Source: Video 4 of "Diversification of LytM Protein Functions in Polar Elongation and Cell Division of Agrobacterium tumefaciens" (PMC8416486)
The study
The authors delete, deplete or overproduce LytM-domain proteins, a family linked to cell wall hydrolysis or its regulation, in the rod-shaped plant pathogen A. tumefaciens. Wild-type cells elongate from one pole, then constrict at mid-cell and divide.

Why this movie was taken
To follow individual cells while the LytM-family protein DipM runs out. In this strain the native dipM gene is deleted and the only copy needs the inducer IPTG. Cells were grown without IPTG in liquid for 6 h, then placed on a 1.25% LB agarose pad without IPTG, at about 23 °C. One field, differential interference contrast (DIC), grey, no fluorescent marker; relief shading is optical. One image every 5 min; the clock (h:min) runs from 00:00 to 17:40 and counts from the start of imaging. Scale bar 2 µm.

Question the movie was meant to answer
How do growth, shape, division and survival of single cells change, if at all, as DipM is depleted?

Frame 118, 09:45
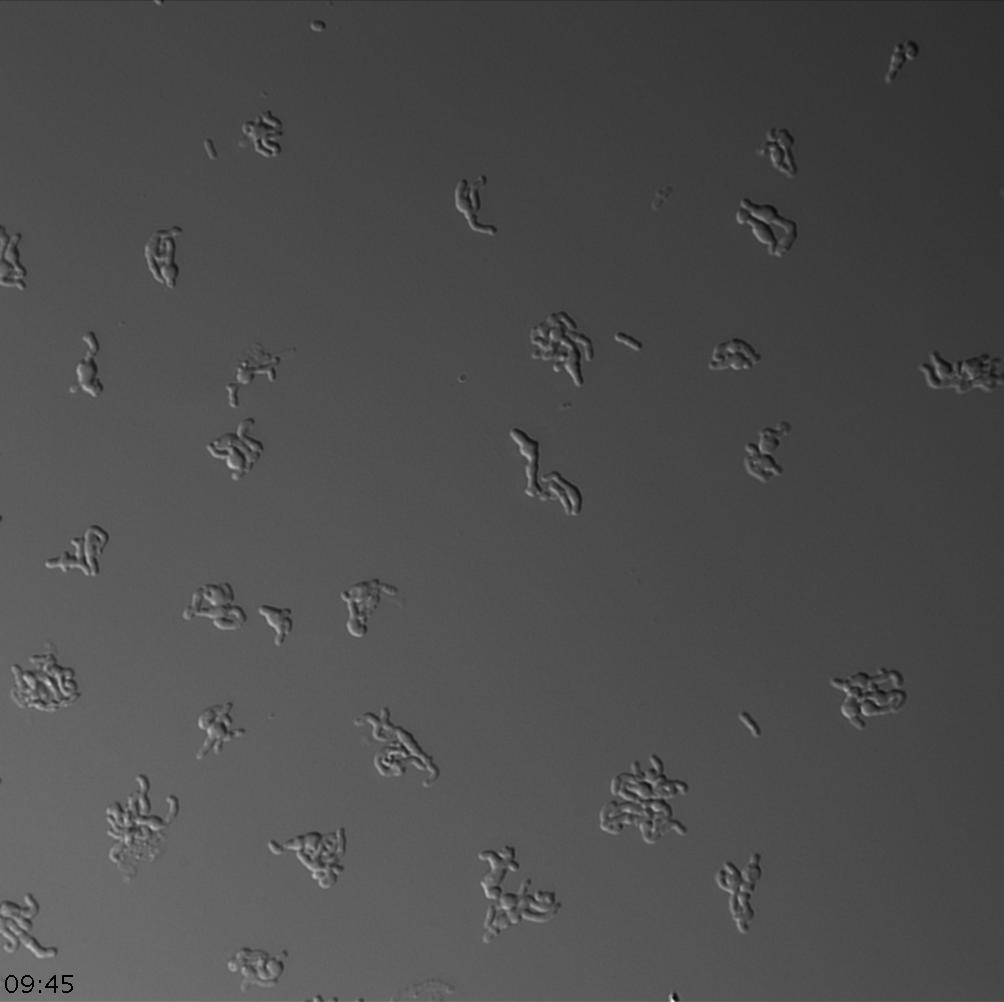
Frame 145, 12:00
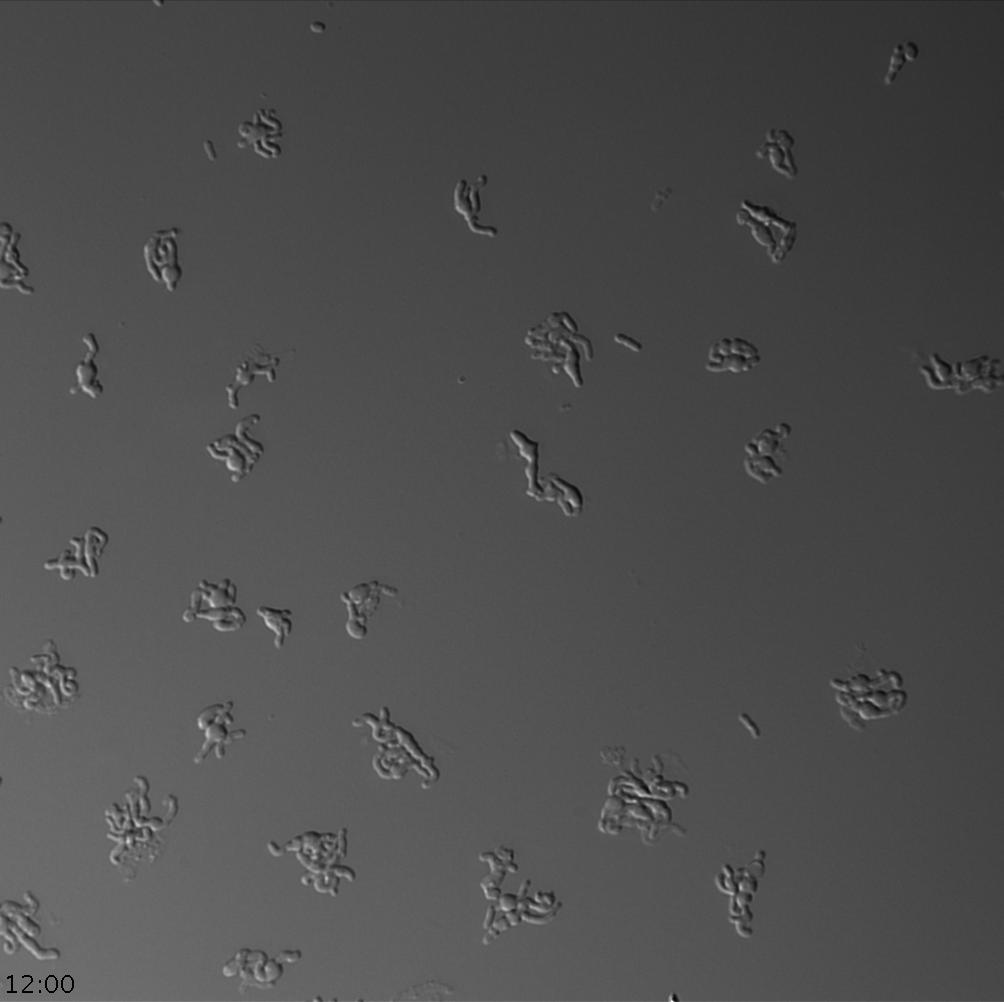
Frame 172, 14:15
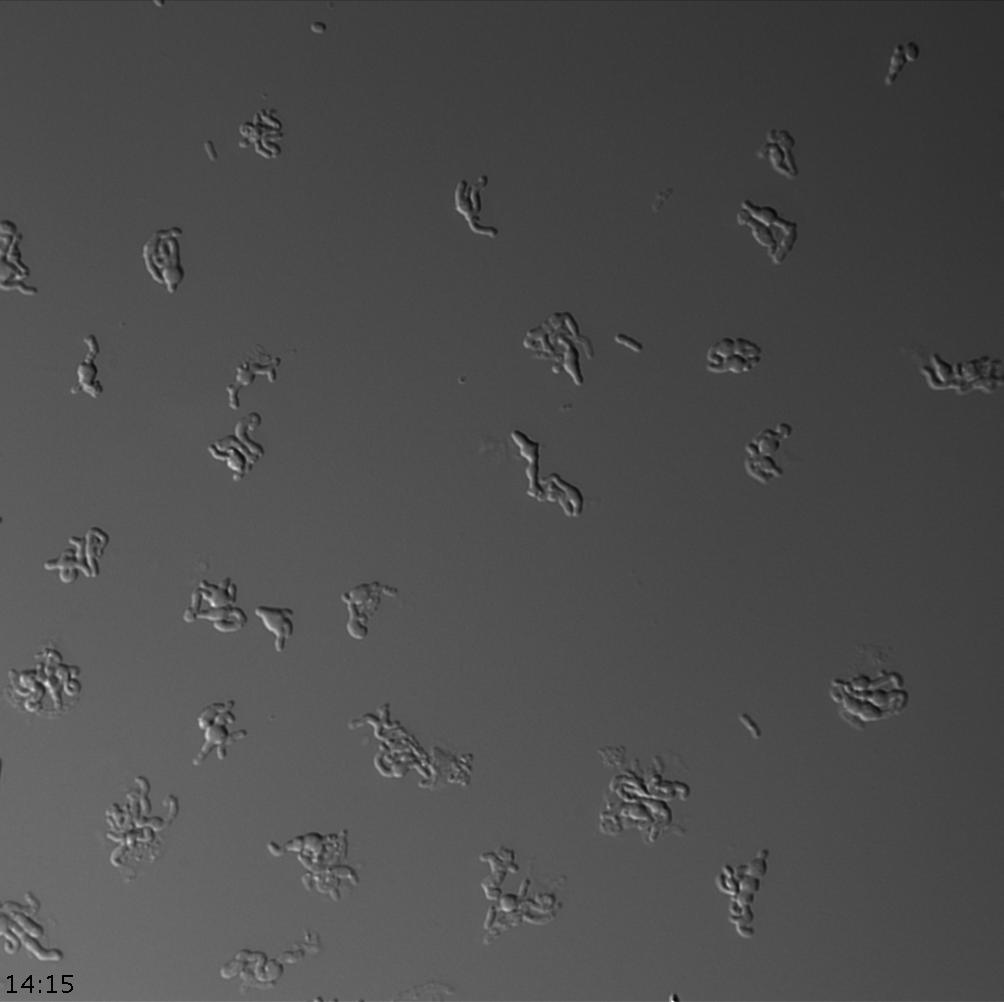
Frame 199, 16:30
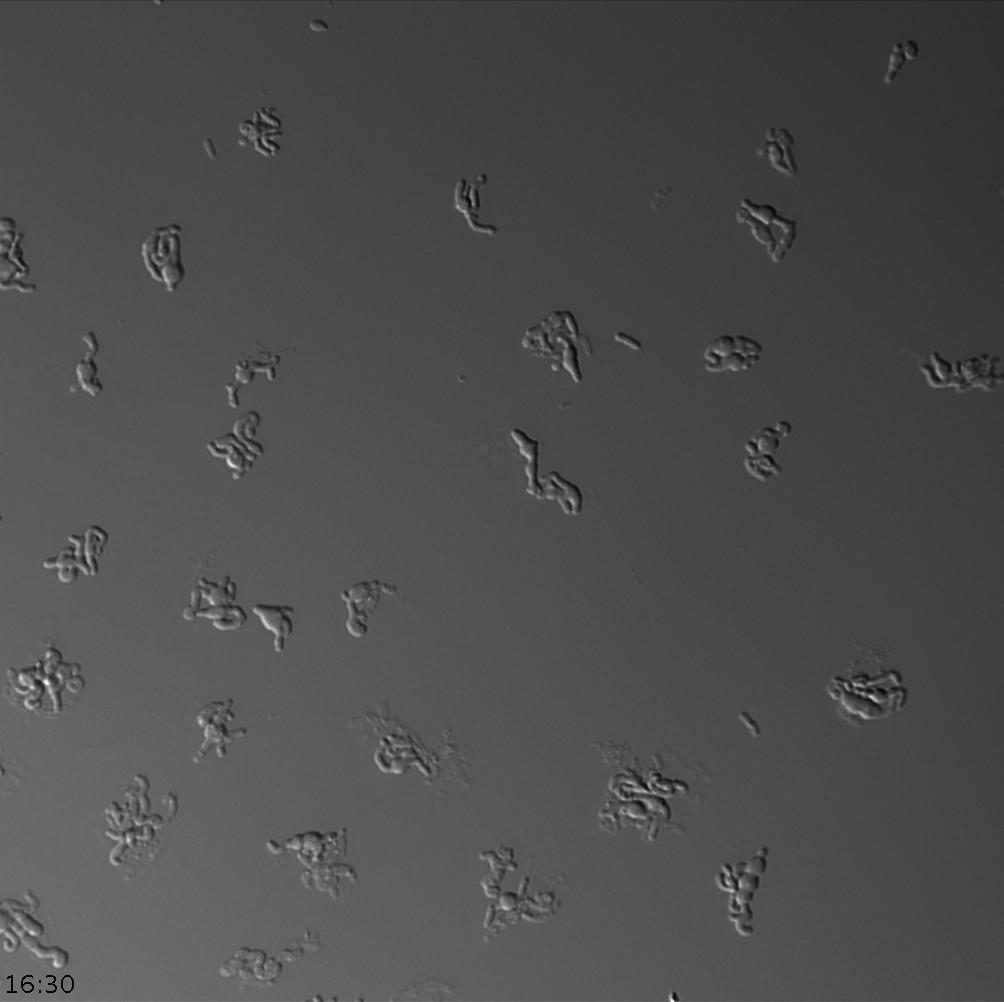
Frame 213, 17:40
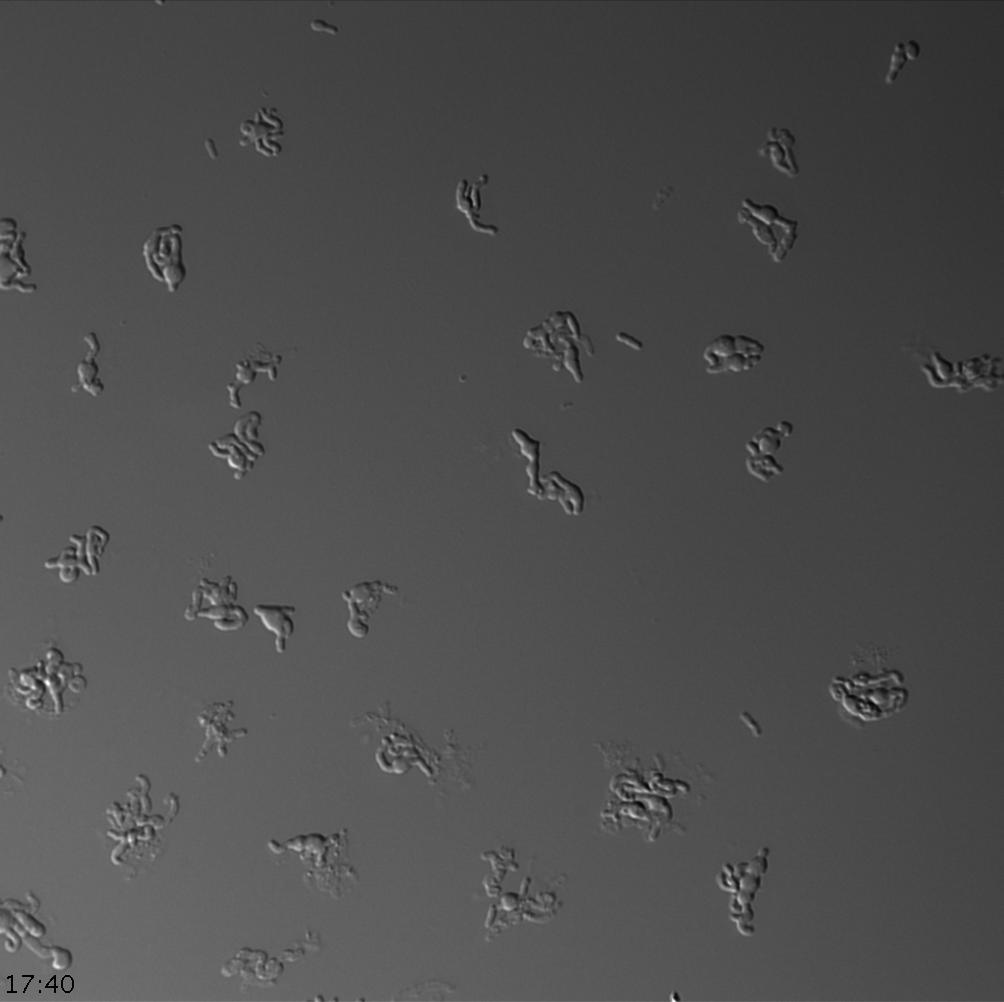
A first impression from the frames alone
A cell unchanged for about 16 h starts polar-looking growth when most of the field has arrested. Seen: the cell is a compact oval until about 16:00, then draws out a narrower extension from one end. My notes measured about 2 to 3.3 µm between 16:30 and 17:40, close to the rate of rods in the first hour. Inference: the pad still supports growth at that place, so general starvation or drying does not easily explain the arrest elsewhere. The cell may be a late-waking dormant cell whose DipM was never diluted by growth, or a suppressor or IPTG-independent mutant. If the first is true, it should deform one or two divisions later. It is one cell, and the movie ends before its first division.

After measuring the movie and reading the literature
One idle cell starts growing after sixteen hours
One of 36 tracked bacteria sat almost unchanged for about 16 hours and then pushed out a rod from one end at a normal early growth rate, at a time when 29 of 31 other cells or cell groups measured in that field were no longer gaining more than 5% in area.

What could not be tested comes first: whether this cell is Agrobacterium, how much DipM it holds, and whether it divides cleanly. The event itself is clear, but it is one cell of 36 tracked.

In this field of Agrobacterium running out of the division protein DipM, most cells elongate, branch and bulge, then stop or lyse. One oval near the top edge barely changes while its neighbours grow, and grows when they have mostly stopped. It is in view from the first frame and can be followed without a break. It is about 2.1-2.4 µm long, optical halo included, until about 15:00, swells from about 14:00, and sends out a rod from about 16:15, reaching 3.9 µm at 17:40. Its final rate, 0.96 ± 0.03 µm/h, lies within the 0.65-1.05 µm/h of nine of twelve objects tracked in the first hour. During outgrowth one end advances 9.5 px and the other 0.5 px. Tilt, drift or a second cell arriving would not do this.

The contrast with the field is real but not absolute. In the last 100 minutes the oval's area rises 54%; two of 31 other objects gain 9-10% and none of the rest more than 4%. From 13:00 to 16:00, however, five of the 31 still gained 5-18%. Another inert rod never wakes, and two lone cells grew for about 4 h and stopped without branching.

Seen: at this one spot the pad still supports elongation after 16 h, so uniform starvation or drying cannot be the whole reason for the arrest. Local exhaustion beside the groups remains possible. Untested: why the cell waited. It may have been dormant, injured or wall-damaged; its body is wider than any rod measured, which speaks against a plain resting rod and keeps a contaminant possible. A cell that does not grow dilutes little protein and may keep its DipM, but elongation does not test this: pre-depleted rods also elongated normally, and the paper places the defect mainly in division.

No confirmed second case was found in five other movies, including 0 of 32 objects in the two related depletion movies; two movies are too short, and one Video 5 candidate was not inspected. The paper does not describe or draw the event in the text and Figures 2 and 5 that I opened. Figure 6 and the Supplementary Figure 7 page were not opened. Variable lag is well known elsewhere (PMC7528005). This is a sound single example of a known kind of behaviour, useful as a check on the pad and a prompt for tagged DipM.

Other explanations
1. Injured or wall-defective cell resuming after repair, about 20%, inside the late-resumption reading: fits the wide body; untested. 2. Contaminant (another bacterium or a germinating spore), about 12%: wide oval body with a thinner outgrowth fits; against, B621 began at similar size and the outgrowth has rod-like width and rate. No identity test possible. 3. Suppressor or IPTG-independent mutant, about 5%: does not by itself explain a 16 h lag; untested. 4. Nutrients from lysing groups, under 10%: some groups lost area at 13-17 h, but the nearest group, about 16 µm away, changed by 3% or less. Timing alone is compatible. 5. Drift-in, tilt, focus or splice, under 2%: not compatible with checks. Against a simple depletion clock for the whole field: two lone cells, B621 and C740, grew to about 31 px and stopped by about 4-5 h without branching, so arrest has more than one cause.

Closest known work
Nearest opened: PMC7528005 (in part): variable single-cell lag in S. aureus inferred from late colony appearance; same kind of variation, different organism, no depletion. PMC3115834 (in part): single-cell time-lapse of YgjD depletion in E. coli, protein lost by dilution and degradation; no late-waking cell in the passages read. PMC8416486 (source, opened in part): same movie, not reported. Nearest by abstract only, not opened: PMC8858994, E. coli cells restarting at once, late or never after stationary phase. Also abstract only: PMC6341109, PMC6172231 (long regrowth lag), PMC5686542 (PopZ depletion in A. tumefaciens). Left as new: only that one such cell occurs in a DipM-depleted Agrobacterium field. No report of it was found in 5 searches, a limited search.

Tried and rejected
Drift into view, tilt, refocus and splice. 'Completely unchanged': narrowed, about 2 h of swelling precede outgrowth. 'Field arrested': narrowed, 2 of 31 objects still gained 9-10% in the last 100 min and 5 of 31 gained 5-18% from 13:00 to 16:00. Strictly one-sided growth: true for outgrowth, not for the swelling. Repeats elsewhere: none confirmed; one Video 5 candidate not inspected. The first drift script failed and one crop was off target.

